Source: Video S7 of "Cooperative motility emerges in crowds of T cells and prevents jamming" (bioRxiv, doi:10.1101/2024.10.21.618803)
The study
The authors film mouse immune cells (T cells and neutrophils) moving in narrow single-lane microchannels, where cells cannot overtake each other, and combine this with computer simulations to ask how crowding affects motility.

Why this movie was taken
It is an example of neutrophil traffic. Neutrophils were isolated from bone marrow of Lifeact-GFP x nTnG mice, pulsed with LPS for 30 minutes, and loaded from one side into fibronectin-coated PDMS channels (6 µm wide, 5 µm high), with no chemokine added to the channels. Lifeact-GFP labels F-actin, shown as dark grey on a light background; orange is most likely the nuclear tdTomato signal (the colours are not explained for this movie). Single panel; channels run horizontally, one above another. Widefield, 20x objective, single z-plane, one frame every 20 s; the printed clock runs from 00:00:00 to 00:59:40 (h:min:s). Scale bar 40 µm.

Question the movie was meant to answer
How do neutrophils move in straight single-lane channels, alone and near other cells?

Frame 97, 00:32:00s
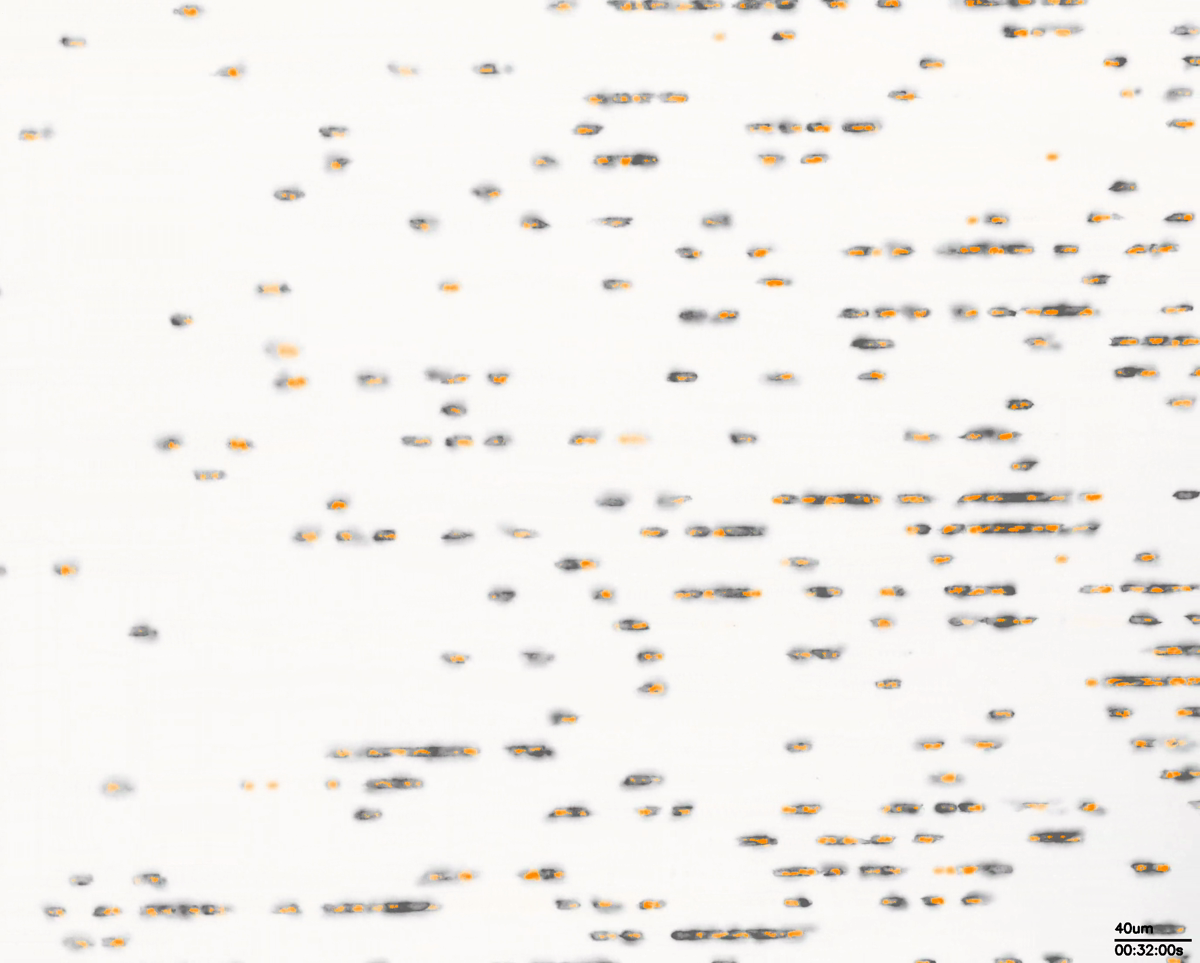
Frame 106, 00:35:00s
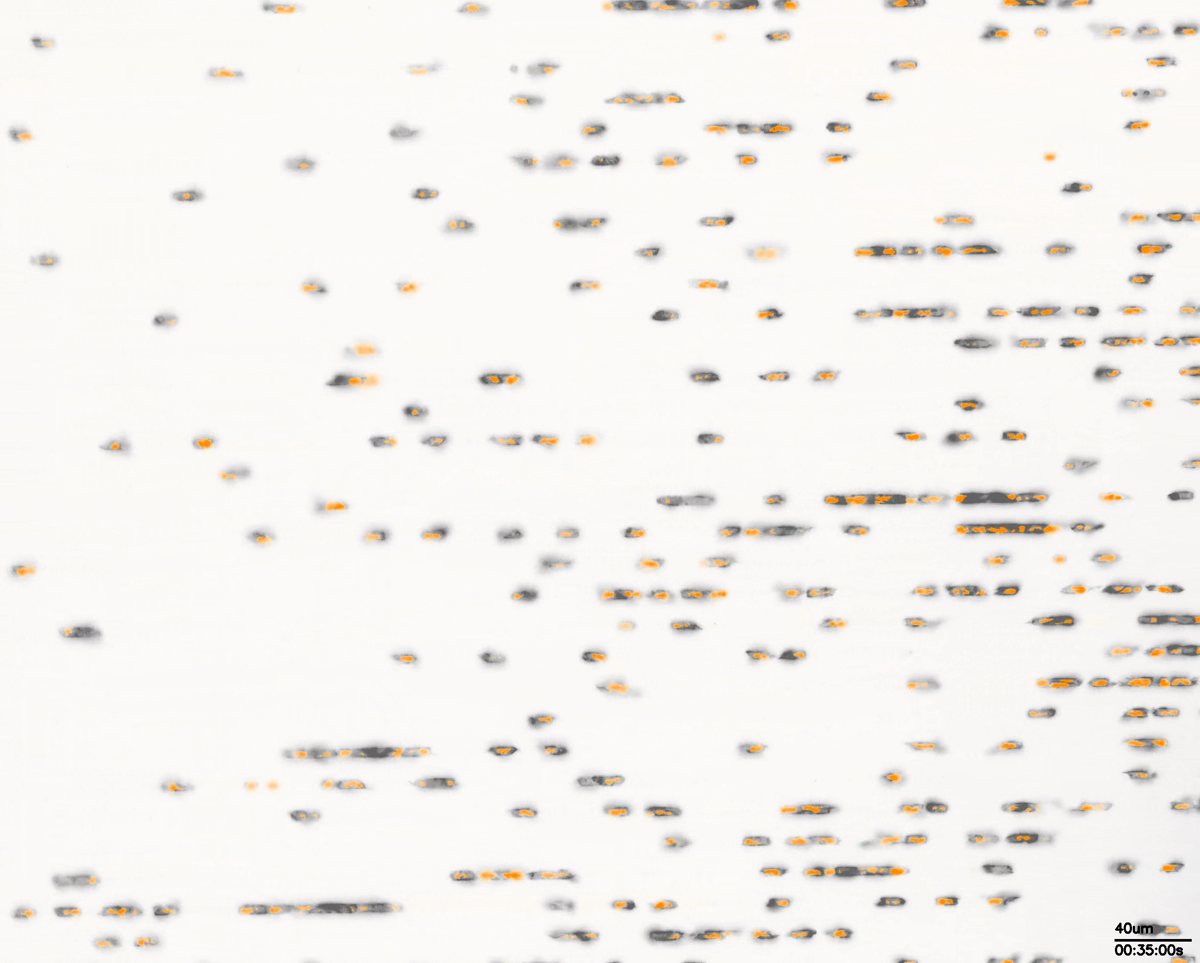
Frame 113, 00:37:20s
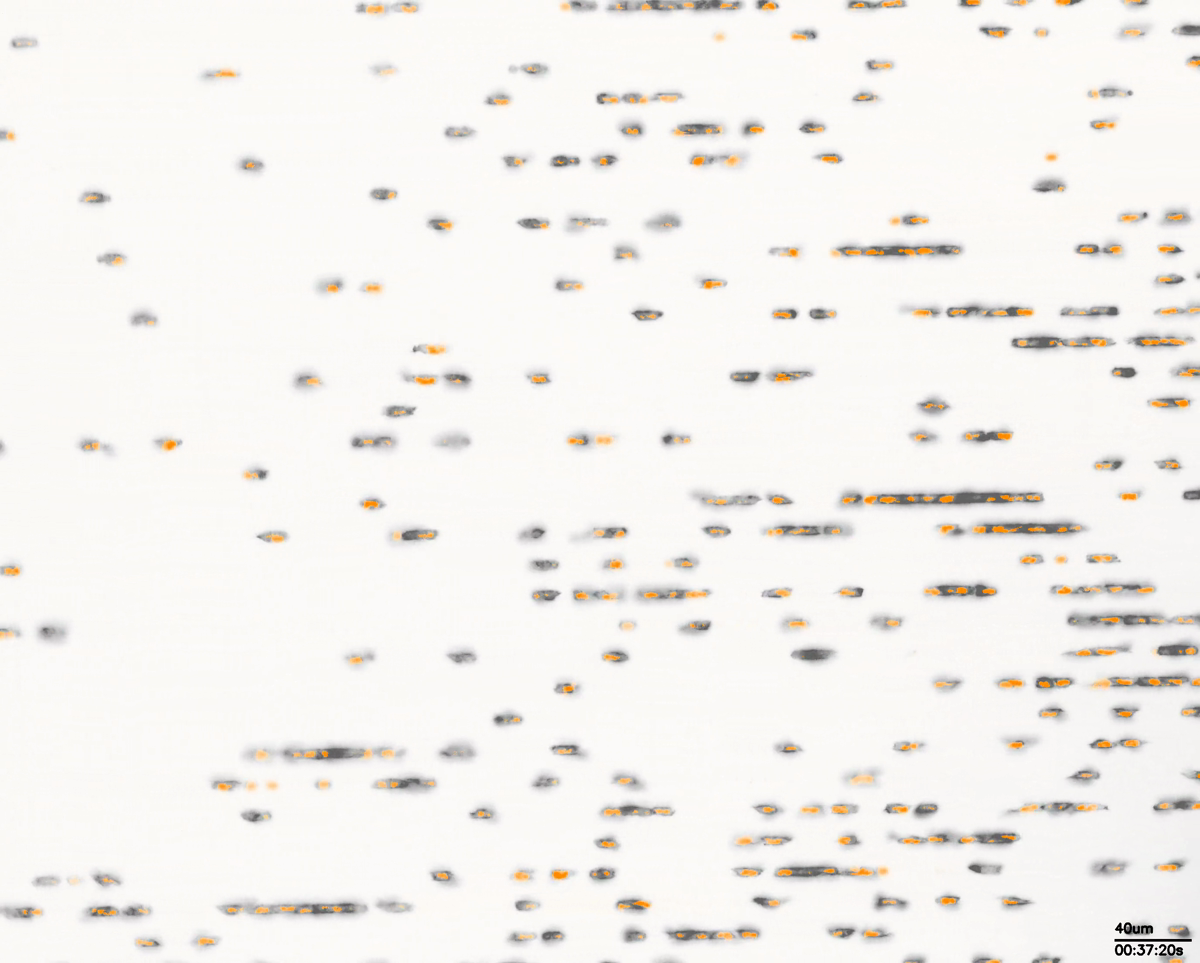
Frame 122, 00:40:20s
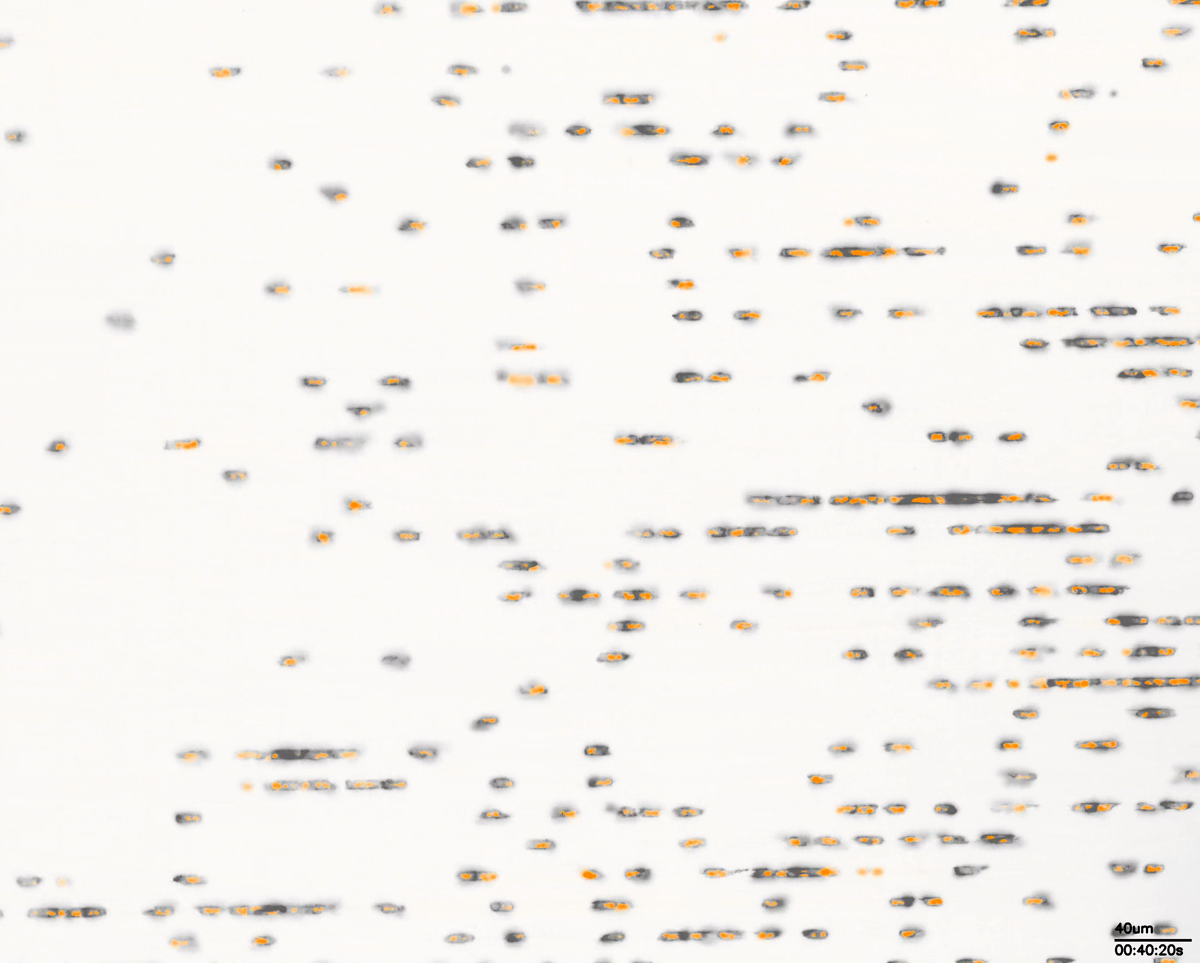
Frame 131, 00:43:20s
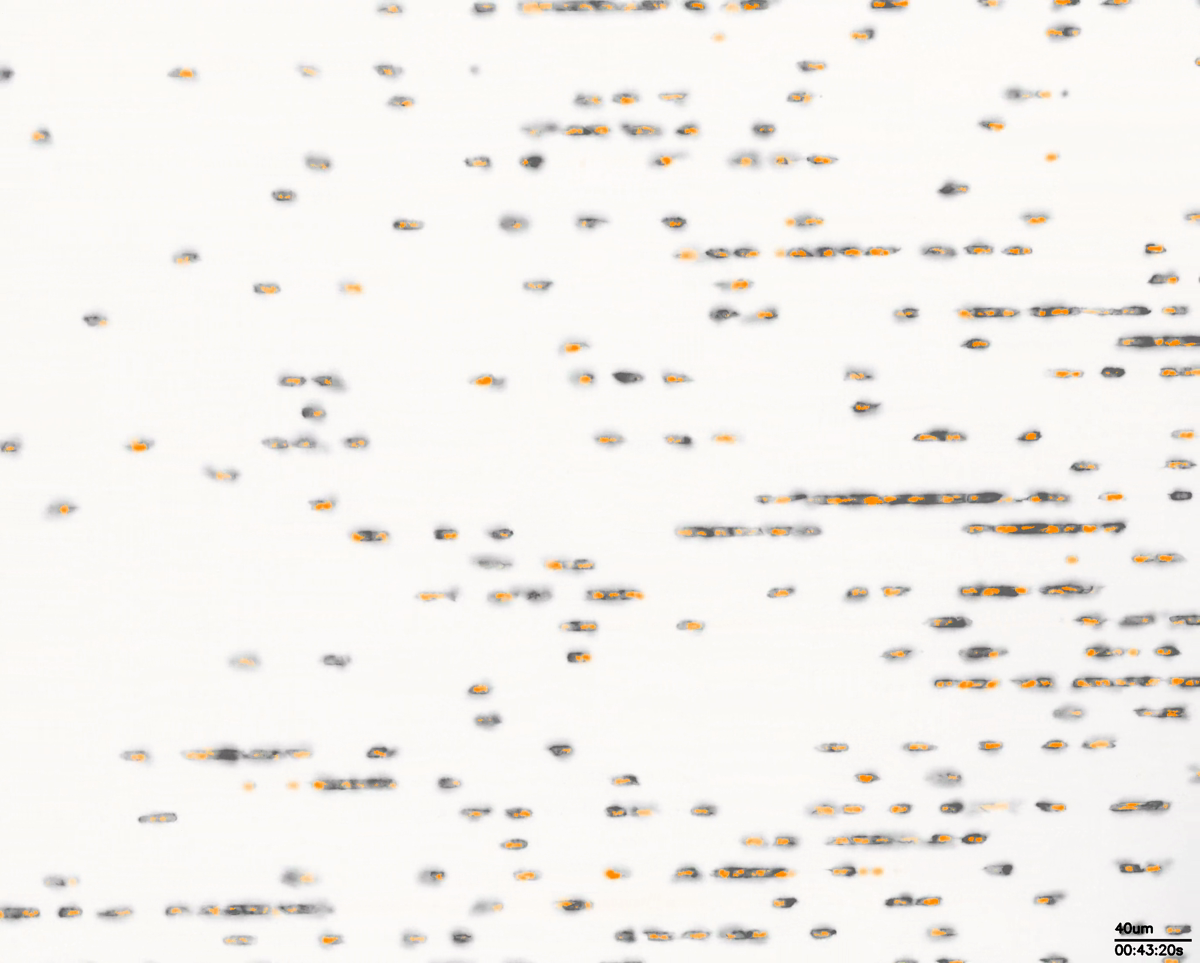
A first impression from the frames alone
A caged cell seems to shuttle back and forth for nearly half an hour. Seen in the sampled frames: an F-actin-poor body with a bright nucleus stays in the gap and moves alternately toward the jam and away from it by roughly 20 µm, without leaving. It is farthest from the jam near frames 113, 133, 153 and 174, which suggests a repeat of about 6-7 min. Inference: it may be a motile cell that repolarises at or near each boundary, giving a natural measure of reversal time. It may also turn without touching, since a gap often seems to remain. The contact sheets are too coarse to prove periodicity or identity.

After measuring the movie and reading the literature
A trapped neutrophil reverses every few minutes
One mouse neutrophil stuck between a cell jam and a slow neighbour moved back and forth about every seven minutes for half an hour, turning each time well before it reached the neighbour, and many unconfined neutrophils in the same movie also turn without touching anything.

A neutrophil in a single-lane channel is caught between a long jam and a dark cell that hardly moves. From frame 87 to the end it shuttles back and forth. The first reader saw this in stills and tracking confirms it: one nucleus followed throughout, nine turns, a full cycle of about 7 min, excursions of 12-24 um. Drift and bulk flow are excluded as the main cause, since about 66 other cells share almost no motion.

The interpretation needs narrowing. The cell is not simply bouncing off two walls. All five turns facing the parked cell happen with 8-20 um of empty channel ahead. Three of four turns facing the jam are within about 5 um of it. The faint leading edge changes sides. The turning points are not fixed channel features, because the same cell earlier turned beyond them.

The rest of the movie makes this ordinary. In 65 of 104 isolated stretches the cell turns at least once with nothing close by, and at least 168 turns occur with more than 50 um clear ahead. So neighbours are not needed for turning. They may still matter: turning is 1.5-1.8 times more frequent with 10-20 um ahead than beyond 50 um. This goes against my first reading of a flat rate, although frequent turners may simply stay near others. T cells in Video S1 turn without contact at least as often, so the habit is not specific to neutrophils.

Is it a clock? That is not shown. The spacing is even in this one cell, but random reversal gives such evenness in 0.6-21% of simulated tracks depending on the assumed dead time, and the cell was chosen by eye. Only 1 of 16 isolated tracks is regular at CV 0.25 or less, no more than chance; pooled intervals are broad and a scan of 39 long tracks found no excess. The mechanism of repolarisation is untested. The suggested use as a boundary-driven reversal time is not supported.

The source paper already shows a spontaneously turning neutrophil and turning-time curves, and its supplementary neutrophil figures add nothing on repeated turning. Oscillatory neutrophil migration in channels without chemoattractant is published in human sepsis, and LPS raises it in a neutrophil-like line. What remains new is small: one mouse neutrophil with the cycle time and the gap measured at each turn. No other neutrophil field movie was available to repeat it.

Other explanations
1. Boundary-triggered or boundary-assisted reversal, about 20%: for, 3 of 4 jam-side turns within ~5 um and the raised rate at 10-20 um; against, 0 of 5 outer turns reach the parked cell, and at 0-6 um the rate is not raised (0.066-0.098/min, only 7-12 turns, touching cells excluded). A mixed case (intrinsic outer turns, contact turns at the jam) is open. 2. Short-range repulsion without contact, about 4%: the 10-20 um excess allows it; the paper's Fig. S4 finds no distance dependence of alignment, but in T cells and plotted only from about 50 um. 3. Passive pushing or channel flow, about 3%: jam-edge velocity r=0.12 at zero lag, -0.52 at +10 frames; parked-cell centre -0.18 at zero, 0.45 at -8; parked left edge -0.52 at -2. These are not negligible, but over ~4 cycles any two oscillating series correlate; gaps remain and global motion is small. 4. Fixed defect or cue, about 2%. 5. Identity swap, about 1%.

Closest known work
Nearest opened: PMC4260850: neutrophils of septic burn patients show spontaneous 'oscillatory migration' in small channels without chemoattractant, with a kymograph. Same: back-and-forth motion, channel, no gradient. Differs: human, kymograph frames 2 min apart, scored by crossing a mid-line; no period or neighbour gap in the passages read. PMC6422936 (opened): LPS raises oscillatory migration (>=3 direction changes) in dHL-60 cells; differs in cell line, gradients, mazes. PMC7153896 (opened): quasi-periodic migration of MDA-MB-231 on closed microlanes; turns at lane ends, images every 10 min. PMC6805013 (opened): reversals of bleb propagation, not migration. Abstract only: PMC8595366 (HL60 reversals under optogenetic input), PMC10553818 (local Rac negative feedback). Left as new: 1 mouse neutrophil with cycle times and the gap measured at each of 9 turns.

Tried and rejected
Population rhythm: velocity autocorrelation has no negative dip; pooled isolated intervals CV 0.98; 0 of 39 long tracks with two autocorrelation peaks >0.4 (null 0.3-1%), though the measure detects the target (0.56, 0.76); 1 of 16 tracks with CV<=0.25, null 7-29%, median CV 0.51 against null 0.32-0.50. Turn rate independent of distance: my first reading, now withdrawn because of the 10-20 um excess. T cells running straighter by eye: withdrawn after the matched count. Debris drift check lost its spots in later frames, so the drift argument rests on global motion. The actin-based tracker misses part of the target's track.

